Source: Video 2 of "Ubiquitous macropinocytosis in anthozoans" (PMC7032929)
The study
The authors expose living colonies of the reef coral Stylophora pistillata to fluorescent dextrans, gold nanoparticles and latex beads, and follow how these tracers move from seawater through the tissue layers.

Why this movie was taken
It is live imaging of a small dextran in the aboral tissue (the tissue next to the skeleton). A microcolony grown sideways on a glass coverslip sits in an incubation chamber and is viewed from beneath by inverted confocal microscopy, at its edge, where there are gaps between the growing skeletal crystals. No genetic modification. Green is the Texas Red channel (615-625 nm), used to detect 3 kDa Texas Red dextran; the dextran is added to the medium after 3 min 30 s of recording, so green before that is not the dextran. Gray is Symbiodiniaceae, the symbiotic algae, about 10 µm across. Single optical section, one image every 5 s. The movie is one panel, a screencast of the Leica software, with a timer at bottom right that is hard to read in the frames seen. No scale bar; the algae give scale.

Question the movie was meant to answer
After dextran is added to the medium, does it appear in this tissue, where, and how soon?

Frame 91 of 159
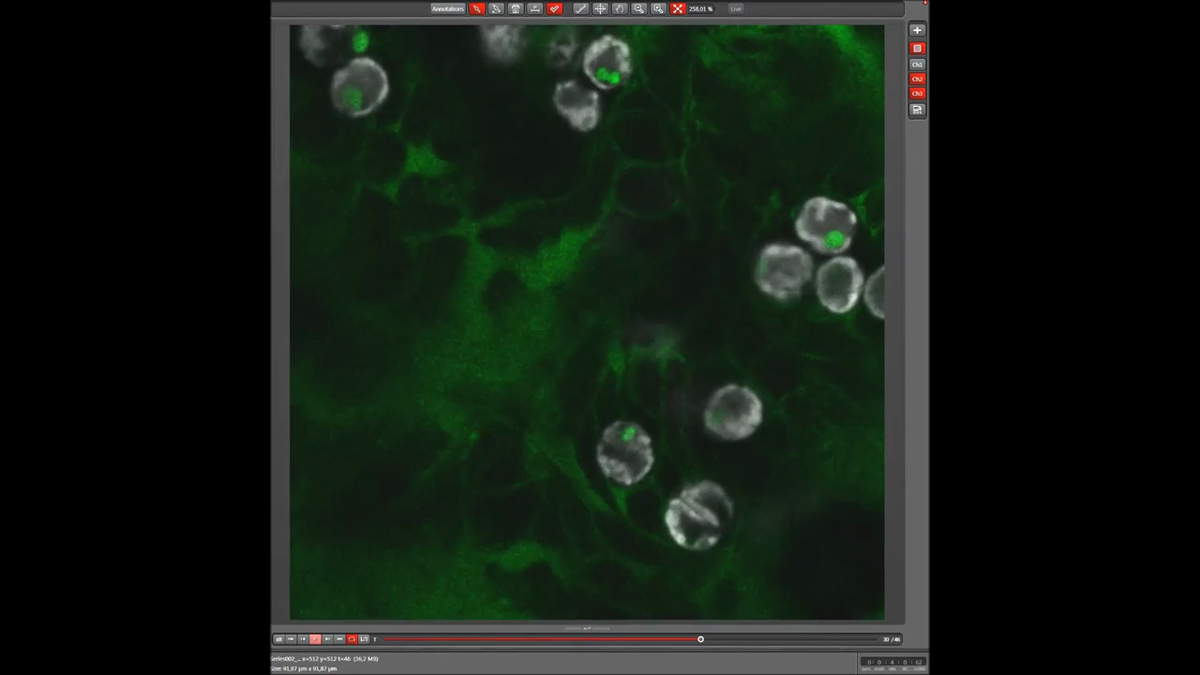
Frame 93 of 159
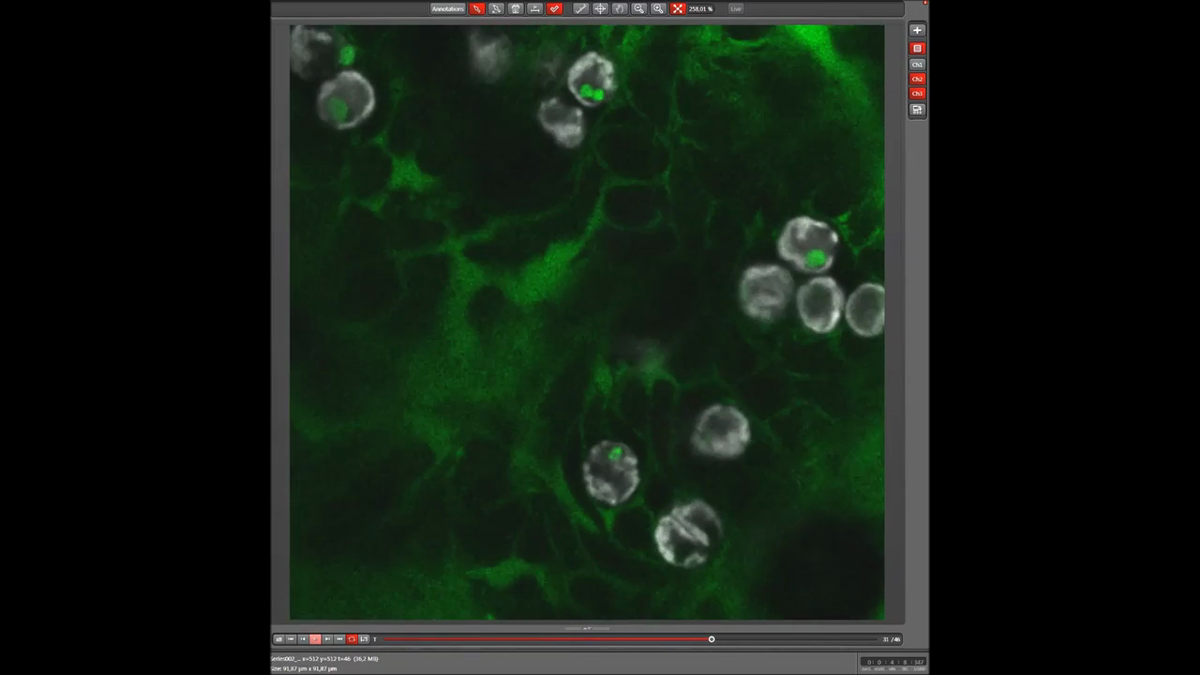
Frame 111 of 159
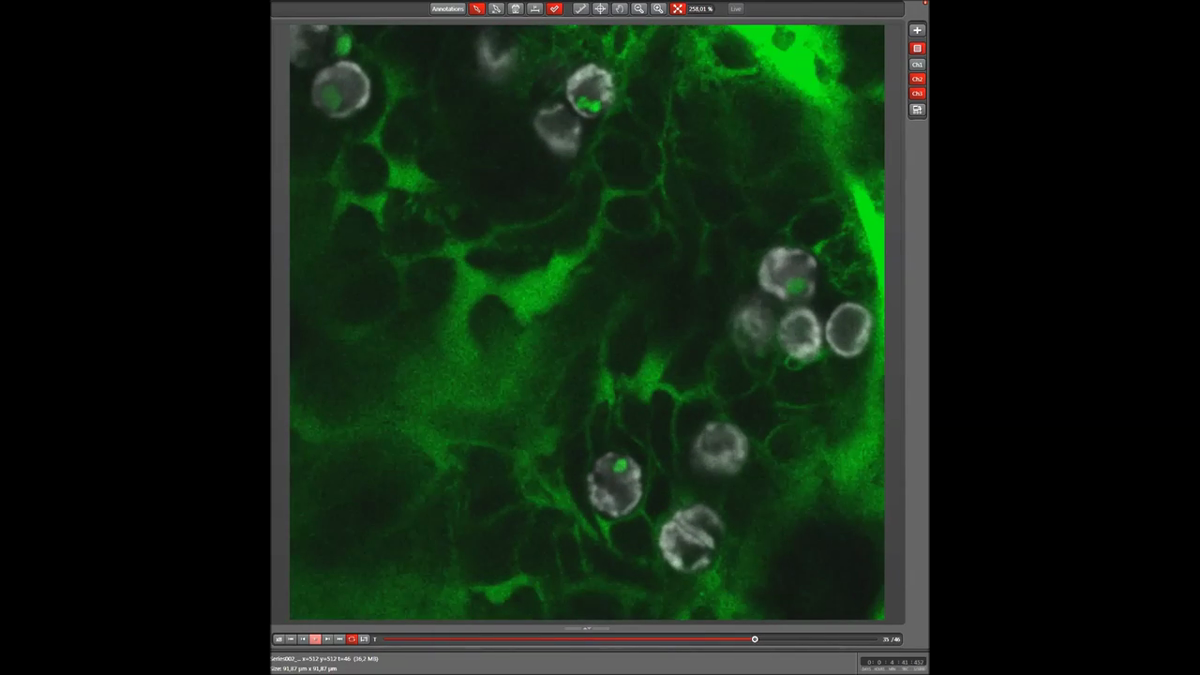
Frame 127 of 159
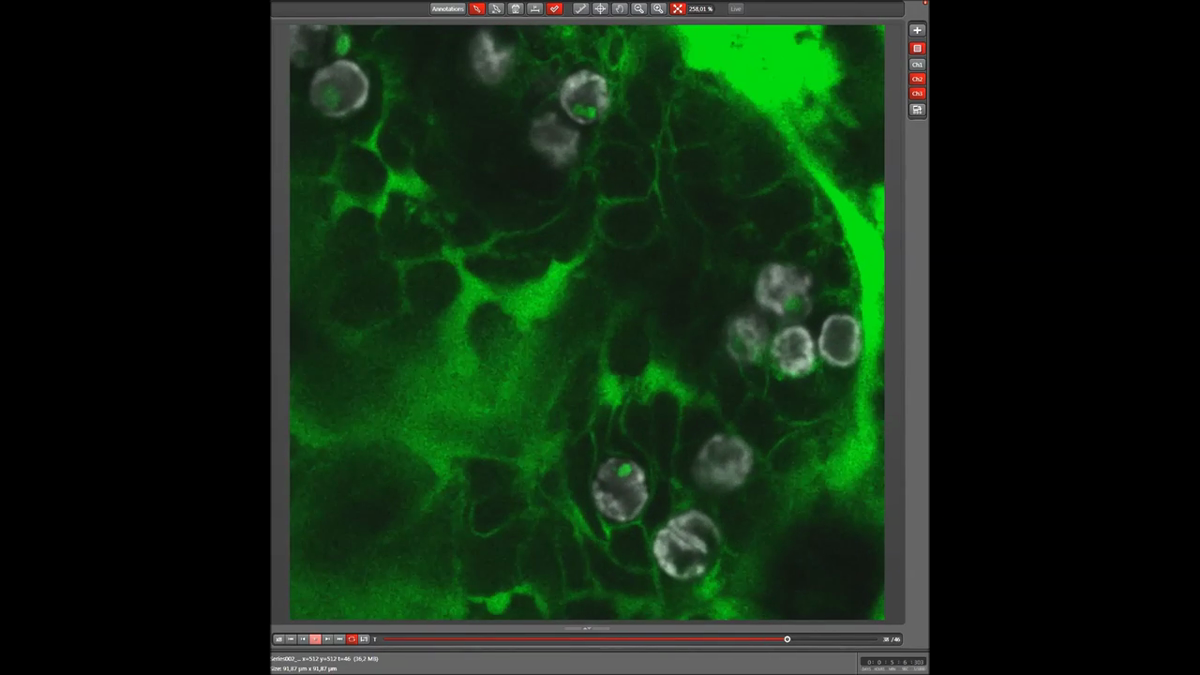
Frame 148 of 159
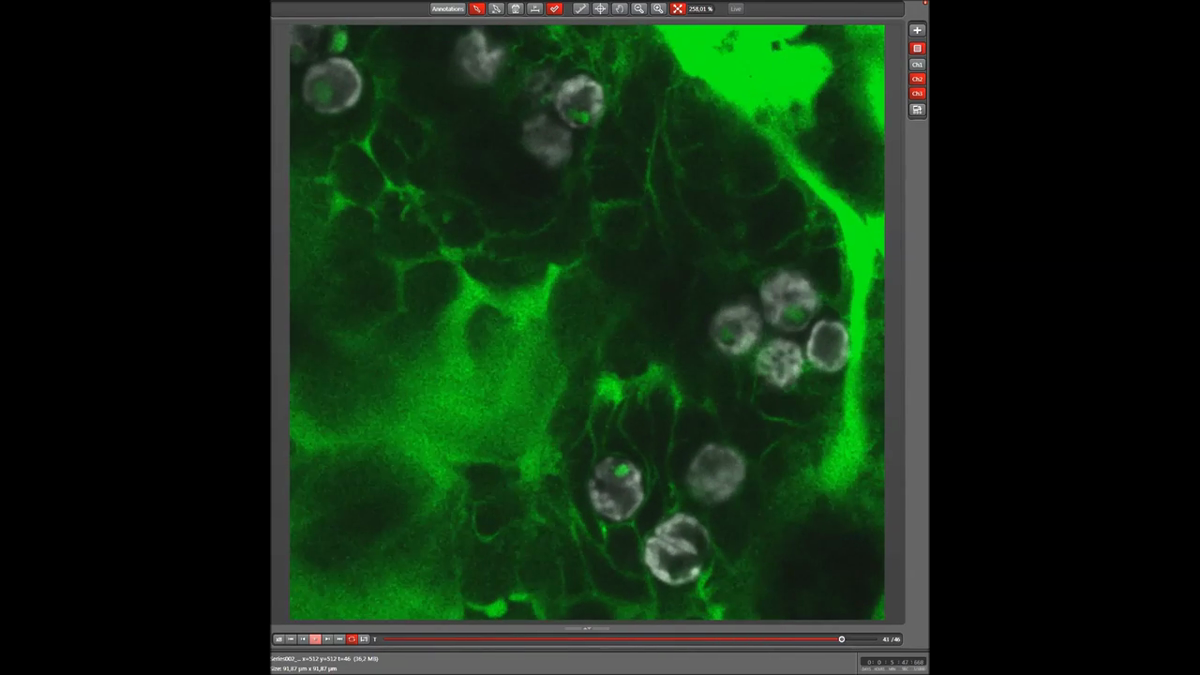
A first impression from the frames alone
Host tissue begins a sustained, sheared displacement shortly after dextran addition. Seen: between frames 1 and 91 the top alga of the trio wanders but ends close to where it began. From frame 91 to 157 it travels steadily, by my rough estimate about one and a half algal diameters (near 14 µm). The lower algae move roughly 6-11 µm and the far-left alga only about 4 µm. Movement along the channel grows with nearness to it, without the matching perpendicular gradient that rigid rotation would give. Pure stage drift would move all algae equally. Inference: the tissue may slide or retract after medium is added (contraction, osmotic or pressure effect), and the main fluid channel may partly open for that reason. If so, tracer delivery and tissue response are coupled, and part of the apparent entry speed reflects the disturbance. The summary says the tissue deforms throughout, but not that the pattern changes after addition.

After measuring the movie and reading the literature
Coral tissue shifts after dye, but also before
In one movie of live coral the tissue does shift and shear after dye is added, but it deformed just as fast before the dye, part of the later shift is the whole picture jumping at once, and dye was already visible first, so a response to the addition is possible but not shown.

The missing tests come first: there is one movie, one addition and no sham, so cause cannot be assigned. What can be tested is whether the tissue's motion changed when dextran arrived.

The displacement is real. From 240 to 373 s the three algae beside the bright channel move 11-16 µm, the lower three 6-10 µm and the far-left one 4 µm, and rigid motion leaves 4.1 µm unexplained. The dye-filled cell outlines show the same gradient, and the tracker recovers imposed motion to within 0.3 µm.

Two findings change its meaning. Between movie frames 92 and 93 the whole field jumps about 3.6 µm: 42 of 42 well-matched patches and 7 of 8 algae lie within 1 µm of the common value, and the timer shows no gap. A stage or chamber knock is the simplest cause, but that is inferred.

Second, the tissue deformed as fast before the dye. Peak non-uniform motion is 0.88 µm per image before and 0.82 after; peak compression is -0.037 and -0.038, and the match survives leaving out each of the 8 algae. With the jump removed, no trio alga has a clearly higher mean speed after addition. The first reader judged by the net displacement of an alga that rose 5 µm and came back, while another moved 9 µm before addition. Nor is the motion sustained; it subsides by about 300 s.

Some measurements favour the first reader. All three trio algae travel further net after addition even without the jump (8.5-13 against 1-3 µm). Accumulated compression is larger (-0.19 against -0.12), though the total non-rigid change is equal. The second burst starts from a quiet minute, 20-40 s after addition, along a different axis. I therefore leave about one chance in four or five to a triggered contraction.

Coupling to dye entry fares worse. Green rises clearly by images 27-28 (215-224 s), before the jump and strong strain. The one channel arm measurable holds 2.8-3.9 µm in 27 of 27 unclipped rows, but only from image 36 on, and the larger compartment is clipped.

The source passages do not discuss this motion, no figure viewed or captioned shows this time-lapse, and the reporting form says experiments were repeated but one example shown. Movement in living coral under the microscope is known: contracting fluid pockets in Acropora polyps and lateral tissue movement on a chip. Anyone timing dye entry should use 8.28 s per image, not 5 s, and register the images first.

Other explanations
(A) Contraction triggered by the addition (touch, flow, osmotic): about 27%. For: onset from quiet within 20-40 s; more one-way travel in 3 of 3 trio algae; larger accumulated compression. Against: equal peak strain rate before; no higher mean speed in the trio; one event, no sham.

(B) Motion opened the channel and sped dye entry: about 4%. Against: dye rises clearly by images 27-28, before the strong motion; 27 of 27 unclipped row measurements stay 2.8-3.9 µm. Limits: width is measured in 1 arm, only from image 36 on, after much of the burst, so earlier opening of that arm is untested; the top-right compartment is clipped and unmeasurable.

(C) Stage drift or tilt as sole cause: under 3%, since 4.1 µm of non-rigid residual remains. A rigid displacement of unknown source does contribute the jump.

(D) Focus change or tilt through a single optical section: contributes, unquantified; about 4% as main cause. Some trio algae blur and others fade out. It could alter apparent strain in both bursts.

(E) Playback artefact: images repeat unevenly, but all timer intervals are about 8.28 s, so the jump is real in acquisition time.

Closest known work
PMC5627507 (passages opened), nearest: in live Acropora primary polyps, calcein-filled pockets at the tissue-skeleton interface contract and expand in confocal time-lapse during continuous incubation. Same: live coral tissue on glass moving without a stimulus. Differs: species, fluid pockets rather than algae and mesh, minutes to hours.

PMC4785229 (passages opened): Pocillopora coral-on-a-chip; a movie legend notes lateral tissue movement, and ROIs were moved to follow algae. Differs: not quantified around an addition.

PMC3103511 (passages opened): the same Stylophora coverslip preparation, dyes by perfusion; motion not analysed in the passages read.

PMC7287070 (passages opened): coral contraction to added GLWamide with vehicle controls, the control lacking here.

Left as new: only the measured strain rates and the 3.6 µm jump in this one movie. Title/abstract only: PMC4659590, PMC6462045. Tambutté 2012 was not found in the search.

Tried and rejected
Every movie frame as a time point: only 38 are distinct. Image boundaries from the counter gave near-duplicate pairs; rebuilt from image changes. A row-gradient test did not quantify the streaks seen at the bottom of image 28; no conclusion drawn. Threshold channel width replaced by half-maximum edges with clipped rows flagged. My first statement that all 49 patches moved within 1 µm was wrong: it is 48 of 49, and 7 of them are weakly matched.

